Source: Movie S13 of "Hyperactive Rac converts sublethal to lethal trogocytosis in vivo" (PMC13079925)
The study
The authors express constitutively active Rac (RacG12V) in border cells, a small group of migratory follicle cells in the fly egg chamber. They film living egg chambers to ask how these cells interact with the much larger germline (nurse cells and oocyte), which is surrounded by somatic follicle cells.

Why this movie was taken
It is a drug-treatment condition testing whether intracellular calcium contributes to the effects of RacG12V border cells. The genotype is slboGal4; UAS-RacG12V, treated with 50 µM BAPTA-AM, a cell-permeable calcium chelator. Green is slbo4XPH-EGFP, marking border cell membranes; magenta is histone-RFP (UbiHisRFP), marking chromatin in nuclei. Both are overlaid on the differential interference contrast (DIC) image. It is a single panel of single z-slices, one every 5 min, with the printed clock running from 0 to 150 min. Scale bar 20 µm. Parts of other egg chambers are also in the field.

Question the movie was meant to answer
When calcium is chelated in egg chambers with RacG12V border cells, what, if anything, happens over time to the egg chamber's size and shape and to its nuclei?

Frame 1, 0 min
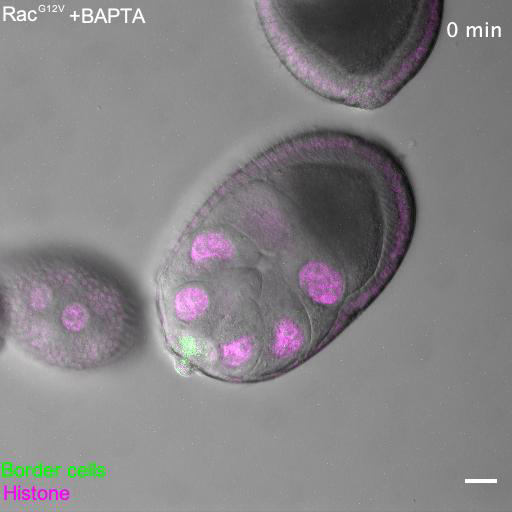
A Drosophila egg chamber is a germline cyst of 15 polyploid nurse cells and one oocyte, joined by ring canals and wrapped in a somatic follicular epithelium. Nurse cells supply the oocyte with RNA, protein and organelles. Border cells normally leave the anterior epithelium at stage 9 and squeeze between nurse cells to reach the oocyte by stage 10, with Rac driving their actin-rich protrusions. Here slboGal4 holds Rac active in the border cells. The test is whether this disturbs the far larger germline, and whether chelating calcium with BAPTA changes the outcome.

The main chamber looks like mid to late stage 9: yolk makes the oocyte opaque, it takes up roughly a third of the 185 µm chamber, and columnar follicle cells cover it. The border cells still sit at the anterior tip, whereas in the study's LacZ control a cluster in a chamber of similar proportions is already among the nurse cells. That is consistent with the failed migration known for RacG12V. Some membrane-marker signal extends into a small bulge outside the tip, perhaps extruded border cell material or a remnant of the stalk attachment.

The germline otherwise appears intact. Nurse cell boundaries are clear, the outline is smoothly ovoid, and histone-RFP fills large, separate nuclei. Several are indented or angular, which could be early distortion or simply the optical section. A single frame cannot show whether BAPTA is protecting anything.

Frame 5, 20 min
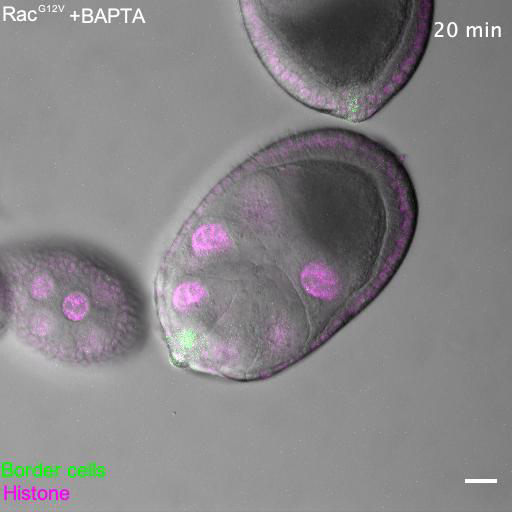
The germline holds its overall form through the first 20 minutes: the chamber keeps its length and smooth ovoid outline, the oocyte has not visibly gained or lost volume, and the border cells remain at the anterior tip. So there is no sign yet of collapse or of nurse cells dumping cytoplasm into the oocyte.

The two nurse cell nuclei nearest the border cells on one flank lose histone-RFP signal gradually from about 10 minutes, and the nucleus on the border cells' other side shows a smaller profile. Nuclear rupture or chromatin loss is possible, but I see no burst of histone into the cytoplasm. Different nurse cell boundaries come into view as these nuclei fade, while more nuclei appear in the younger neighbouring chamber. The single plane is therefore probably cutting a different level, so the fading cannot be read as nuclear damage.

The small bulge at the tip flattens, perhaps for the same reason.

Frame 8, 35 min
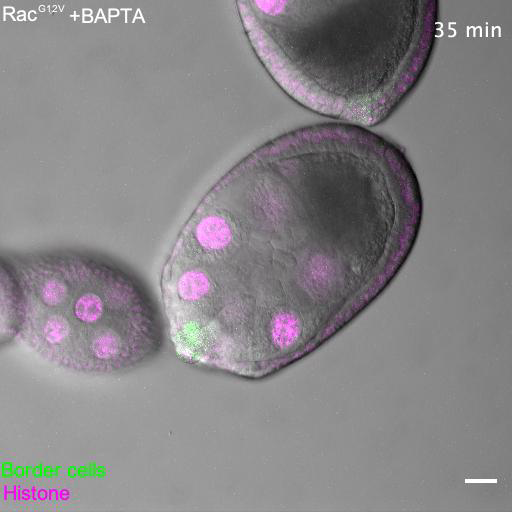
The germline cytoplasm changes texture before its nuclei do. The smooth nurse cell boundaries, still crisp at 20 minutes, are mostly gone by 35, replaced by irregular, grainy cytoplasm, and the border between nurse cells and oocyte blurs. The darkest part of the ooplasm begins to shrink, by roughly a quarter. The membranes may be failing or organelles clumping. The focal plane is also drifting, since more nuclei sharpen in both neighbouring chambers, so part of this could be a different level of the same tissue.

The chamber itself does not collapse: it stays about 186 µm long and 121 µm wide. The flank beside the tip becomes more angular. The RacG12V border cells stay at the tip with a somewhat broader membrane signal, so active Rac has not moved them toward the oocyte.

One of the two nurse cell nuclei that had faded regains strong histone-RFP at 35 minutes, in the same place with a compact outline. This supports the earlier reading that it had left the focal plane rather than lost its chromatin. The nucleus beside the oocyte blurs meanwhile. The two nuclei on the opposite flank, indented at 20 minutes, become round, because the section crosses their fuller middle or because they have relaxed; either way, this argues against progressive crushing there.

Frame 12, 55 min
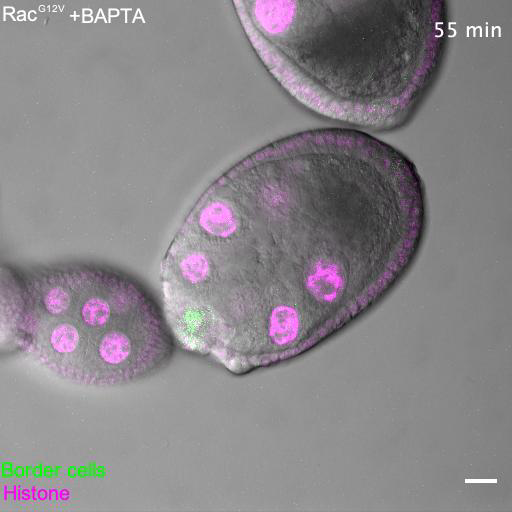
The germline is deteriorating inside an almost unchanged outline. Nurse cell cytoplasm is now coarsely granular, and the opaque ooplasm clears from its margins inward, its darkest area roughly halving in 20 minutes. The older neighbouring chamber's ooplasm becomes granular too while its visible nucleus keeps dispersed chromatin, so cytoplasmic change can come first. In the LacZ control the ooplasm stays uniform over the same span, which makes real disorganisation more likely than focus alone.

Nurse cell chromatin has probably begun to condense. From about 40 to 45 minutes, histone-RFP brightens and gathers toward the rim of two nuclei on opposite flanks, and the nucleus beside the oocyte becomes an irregular, lobed ring by 55. Mid-level sections around large nucleoli could look similar, but several nuclei change together. Histone stays confined to the nuclei, so rupture is not evident.

A notch deepens between the RacG12V border cells and the neighbouring flank, and the surface beside it rounds into a small knob by 50 to 55 minutes, perhaps from local contraction or loosening of follicle cells. The chamber shortens by only about 2%. In the study's untreated RacG12V movie, by contrast, the anterior end blebs and draws back from early on, well before nuclei condense.

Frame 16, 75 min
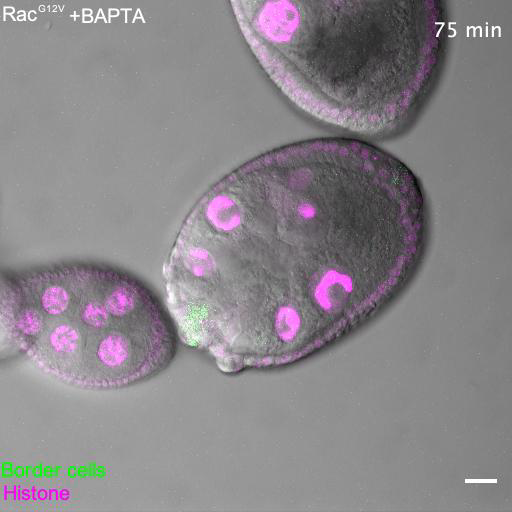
Nurse cell nuclei in the main chamber are now clearly condensing their chromatin. Beside the oocyte, histone-RFP gathers from a lobed ring into a thick horseshoe within a faint nuclear outline. The large flank nucleus becomes a crescent, and the smaller one breaks into uneven patches. Histone stays inside these nuclei, so this looks like remodelling rather than rupture.

The nucleolus explanation no longer suffices: several nuclei change in sequence, while those in the younger chamber stay round with dispersed chromatin. Focus still drifts, but it should not produce this difference alone. Condensed nurse cell chromatin marks germline death in mid-oogenesis (PMC5712531), although death itself is not reported here. BAPTA toxicity is not needed to explain it, because RacG12V chambers without BAPTA in the same study condense their nurse cell chromatin too; toxicity could still change the timing.

A compact histone body appears near the oocyte boundary at 70 minutes. It could be a condensed nurse cell nucleus or the oocyte's karyosome entering the plane.

The chamber shortens by about 3% and becomes about 3% broader, so its section area is unchanged: it rounds slightly rather than collapsing. The border cells stay at the tip. BAPTA has therefore not kept the nuclei unchanged, although gross shape persists.

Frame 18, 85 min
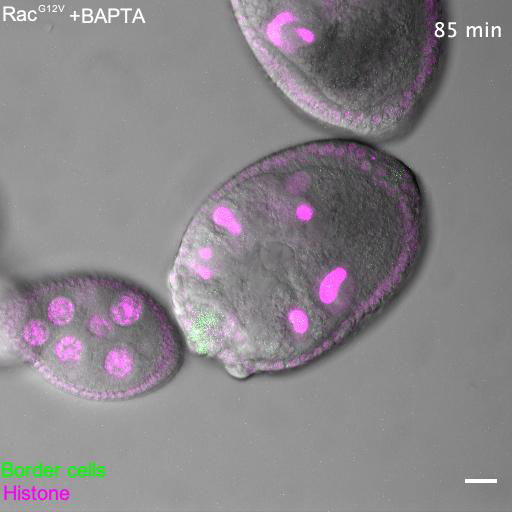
Chromatin condensation in the nurse cells now goes further. Within 10 minutes, the open ring and horseshoe nuclei close into dense, solid bodies, and the patchy nucleus on the flank resolves into two clumps. Beside the oocyte, faint histone-RFP still surrounds the condensed mass, so chromatin is probably collapsing within its nucleus; no clear spill into the cytoplasm is visible. The compact body near the oocyte boundary is roughly 10 µm across, large for a karyosome and more likely another condensed nurse cell nucleus.

A nucleus in the older neighbouring chamber also changes, from round at 75 minutes to a crescent with a separate lobe, so this is not peculiar to one chamber. The younger chamber keeps dispersed chromatin. The young chamber in the untreated RacG12V movie does so too, which fits stage-dependent slbo-driven Rac expression, though a stage-dependent sensitivity to dying would look the same.

The chamber holds its size, and the border cells stay at the tip, their marker signal more diffuse. The ooplasm is now grainy and only slightly darker than the nurse cell region, with no traceable border between them. Large-scale dumping is not seen, but smaller mixing of cytoplasm cannot be excluded. Nuclear condensation is thus proceeding without gross collapse.

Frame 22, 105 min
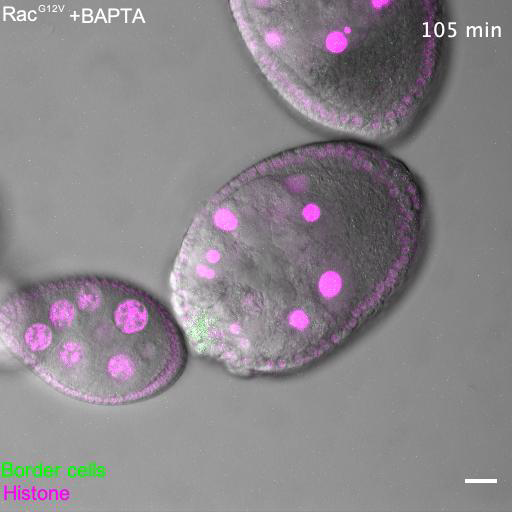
The condensed nurse cell nuclei now round up, as if their compacted chromatin has let go of the nuclear envelope and is settling into a compact mass; this looks like pyknosis. Beside the oocyte, the histone-RFP mass shortens from a bean about 26 by 13 µm to an oval about 18 by 15 µm, while the faint halo around it fades. The large flank nucleus draws in its tail, and the patchy one remains as separate clumps, one now round. That could be fragmentation or a section through a lobed body. A small histone body sharpens near the border cells by 105 minutes, close to where a nurse cell nucleus faded early on; it may be that nucleus, now condensed, or a somatic nucleus.

The older neighbour also gains a round body with a small satellite, while the younger chamber keeps dispersed chromatin.

The chamber does not collapse: it stays about 176 µm long and 127 µm wide. Its oocyte can no longer be delimited, so only large dumping can be excluded. The anterior knob flattens, perhaps through a focal shift. Nuclear degeneration and chamber shrinkage are thus separable here. In the untreated RacG12V movie the chamber draws in before its chromatin condenses, so it is the shrinkage rather than the condensation that is missing with BAPTA, at least in this single example.

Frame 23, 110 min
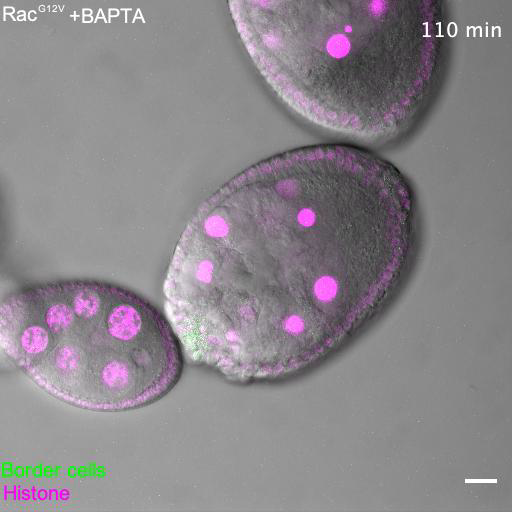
Condensed nurse cell chromatin stays compact, with no sign of further breakdown. On the flank, the round clump and its two-lobed neighbour, separate at 105 minutes, are replaced by a single two-lobed histone-RFP body. The clumps may have coalesced, or they may always have been lobes of one mass joined outside the earlier plane; one 5-minute step in a drifting section cannot tell. Either way, this weakens the fragmentation reading from 105 minutes. The mass beside the oocyte becomes slightly rounder, now about 17 by 15 µm, as expected for compacted chromatin minimising its surface within a degenerating nucleus.

The small histone body near the border cells persists beside a similar one. At about 6 µm, it could be a somatic cell nucleus as easily as a condensed nurse cell nucleus.

The chamber drifts but keeps its length and width within about 1%. The border cells stay at the tip, and the younger chamber keeps dispersed chromatin. No oocyte border can be traced, but nothing suggests a rapid transfer of nurse cell cytoplasm. Pyknosis thus persists without collapse.

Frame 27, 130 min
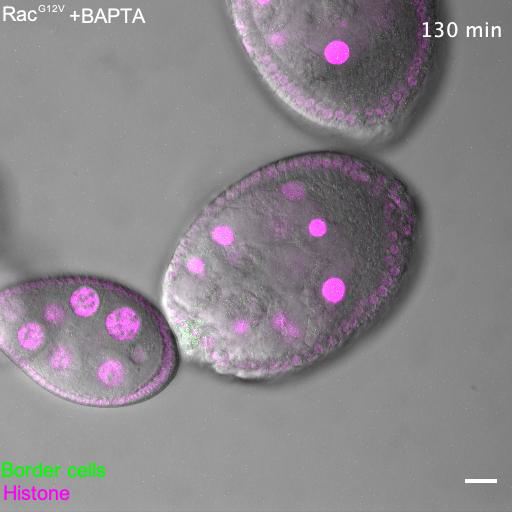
Pyknosis has largely reached a plateau in the nurse cells. Beside the oocyte, the condensed nucleus stays a smooth sphere about 15 to 16 µm across, and its smaller companion holds near 12 µm, so chromatin compaction there is probably complete or very slow.

The two-lobed flank body shows a larger and a smaller lobe joined by a narrow neck at 120 minutes, and then mainly the larger remains. Lobes of one irregular mass, crossing the plane at different levels, fit better than coalescence, though budding is possible. The condensed nucleus on the opposite flank fades progressively into two diffuse patches. Follicle nuclei nearby sharpen at the same time, favouring a changing section over chromatin release, but dissolution is not excluded.

The germline still neither collapses nor visibly dumps. The chamber tilts slightly, with its overall size nearly maintained. The RacG12V border cells' membrane signal remains at the tip but falls by about a third or more in these 20 minutes. The cells may be losing membrane integrity, dying or leaving the plane; the marker alone cannot say which. The younger chamber keeps dispersed chromatin.

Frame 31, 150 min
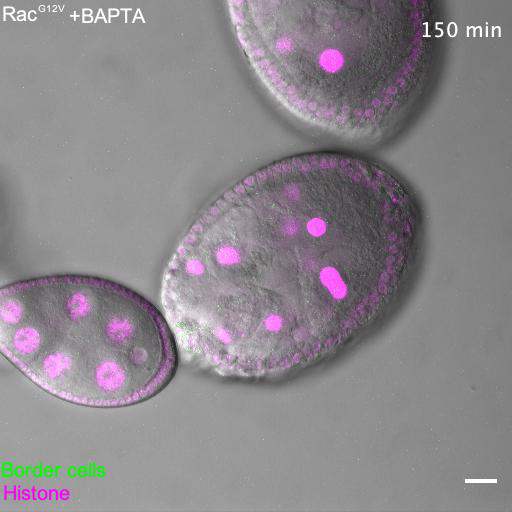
Condensed nurse cell chromatin stays compact, but the picture is less settled than a plateau. Beside the oocyte, the round mass lengthens at 135 minutes, becomes two-lobed by 140 and ends as a waisted body about 24 by 13 µm. A second pyknotic mass entering the plane could explain this, as could one mass constricting. On the flank with the diffuse patches, one sharpens into a compact, round body, which weakens the dissolution reading.

The large nucleus on the other flank moves steadily inward by about 13 µm while its neighbour barely shifts, so degenerating nuclei are probably loosely anchored, with a tilting section perhaps contributing. Most follicle nuclei remain dispersed, but a few small, intense histone-RFP specks lie at the posterior pole, possibly dying follicle cells.

The chamber keeps its ovoid outline, ending about 5% shorter than it began. The border cells' marker is now nearly gone from the tip, through loss of the cells, death or defocus. Across 150 minutes, then, this BAPTA-treated RacG12V chamber avoids collapse yet undergoes pyknosis-like change, as does the older neighbour in view. Untreated RacG12V nurse cell nuclei also condense, so BAPTA need not be the cause, whereas the early shrinkage seen without it is absent here. One chamber per condition, and no BAPTA-only control, leave that suggestive rather than shown.

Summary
Nurse cells, border cells and follicular epithelium form one connected egg chamber, so active Rac in a few border cells could affect the large germline. In this RacG12V chamber treated with BAPTA, the border cells stay at the anterior tip. For about 20 minutes the germline looks intact. By 35 to 40 minutes nurse cell boundaries are largely lost from view, the cytoplasm turns granular, and the opaque ooplasm starts to clear. Chromatin begins gathering at nuclear rims at about 40 to 55 minutes, forms rings and crescents by 75, dense bodies by 85, and ovals to near-spheres by 105 to 115. Beside the oocyte, a histone-RFP profile falls from about 27 to 15 µm; a two-lobed body lies there at 150 minutes. This looks like pyknosis, probably part of germline death. The older neighbour changes similarly, its cytoplasm before its nuclei, while the younger chamber keeps dispersed chromatin. The chamber stays ovoid throughout. The oocyte border is untraceable by 85 minutes, so small transfers of cytoplasm cannot be excluded.

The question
With calcium chelated, the egg chamber largely keeps its size and shape: it is steady to 40 minutes, shortens from about 186 to 177 µm by 75 while broadening by about 5%, and then barely changes. Section area ends perhaps 3 to 10% down, the range reflecting a blurred edge and tilt. The nurse cell nuclei nevertheless condense. The untreated RacG12V movie differs in shape, not in nuclear fate: its anterior end blebs and draws in, cutting the tip-to-oocyte distance by about a tenth within 50 minutes, and chromatin condenses only at about 110. The LacZ control keeps dispersed chromatin for 150 minutes. So BAPTA appears to blunt shrinkage without preventing condensation, which suggests shrinkage is not required for nuclear collapse. With one chamber per condition, no BAPTA-only or vehicle control, and no calcium reporter, this is suggestive; volumes from z-stacks in several chambers would test it.

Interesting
1. The cytoplasm is disorganised before the nuclei condense. In the LacZ control the ooplasm's dark area is stable, so focus alone is an unlikely explanation. In another untreated RacG12V movie, labelled nurse cell membranes persist while chromatin condenses and break later near the oocyte, so the boundaries lost here may be masked by granular cytoplasm rather than dissolved. Confidence is moderate for the texture change and low for membrane failure; a germline membrane marker and a nuclear-barrier reporter under BAPTA would decide.

2. Most follicle nuclei stay uncondensed at 150 minutes while nurse cell chromatin collapses, but a few small intense histone specks appear at the posterior pole, where some slbo membrane marker is also seen around 65 to 85 minutes. Active Rac may therefore also act from posterior follicle cells, next to the oocyte. Confidence is low; restricting Rac to one pole, with caspase reporters, would test it.

3. The border cell membrane signal rises to about 45 minutes and then falls to about a quarter of its starting level by 150. In untreated RacG12V, filmed at the same interval, it is nearly maintained, so bleaching is less likely than cell loss, death or defocus. Confidence is low; a border cell nuclear marker and a viability dye would distinguish these.

4. In the study's caspase-inhibitor (Q-VD) movie, RacG12V nurse cell chromatin stays dispersed although the chamber is strongly pinched. Together with this movie, shape change and condensation look separable in both directions. Confidence is moderate, from single examples; combining Q-VD with BAPTA would test independence.

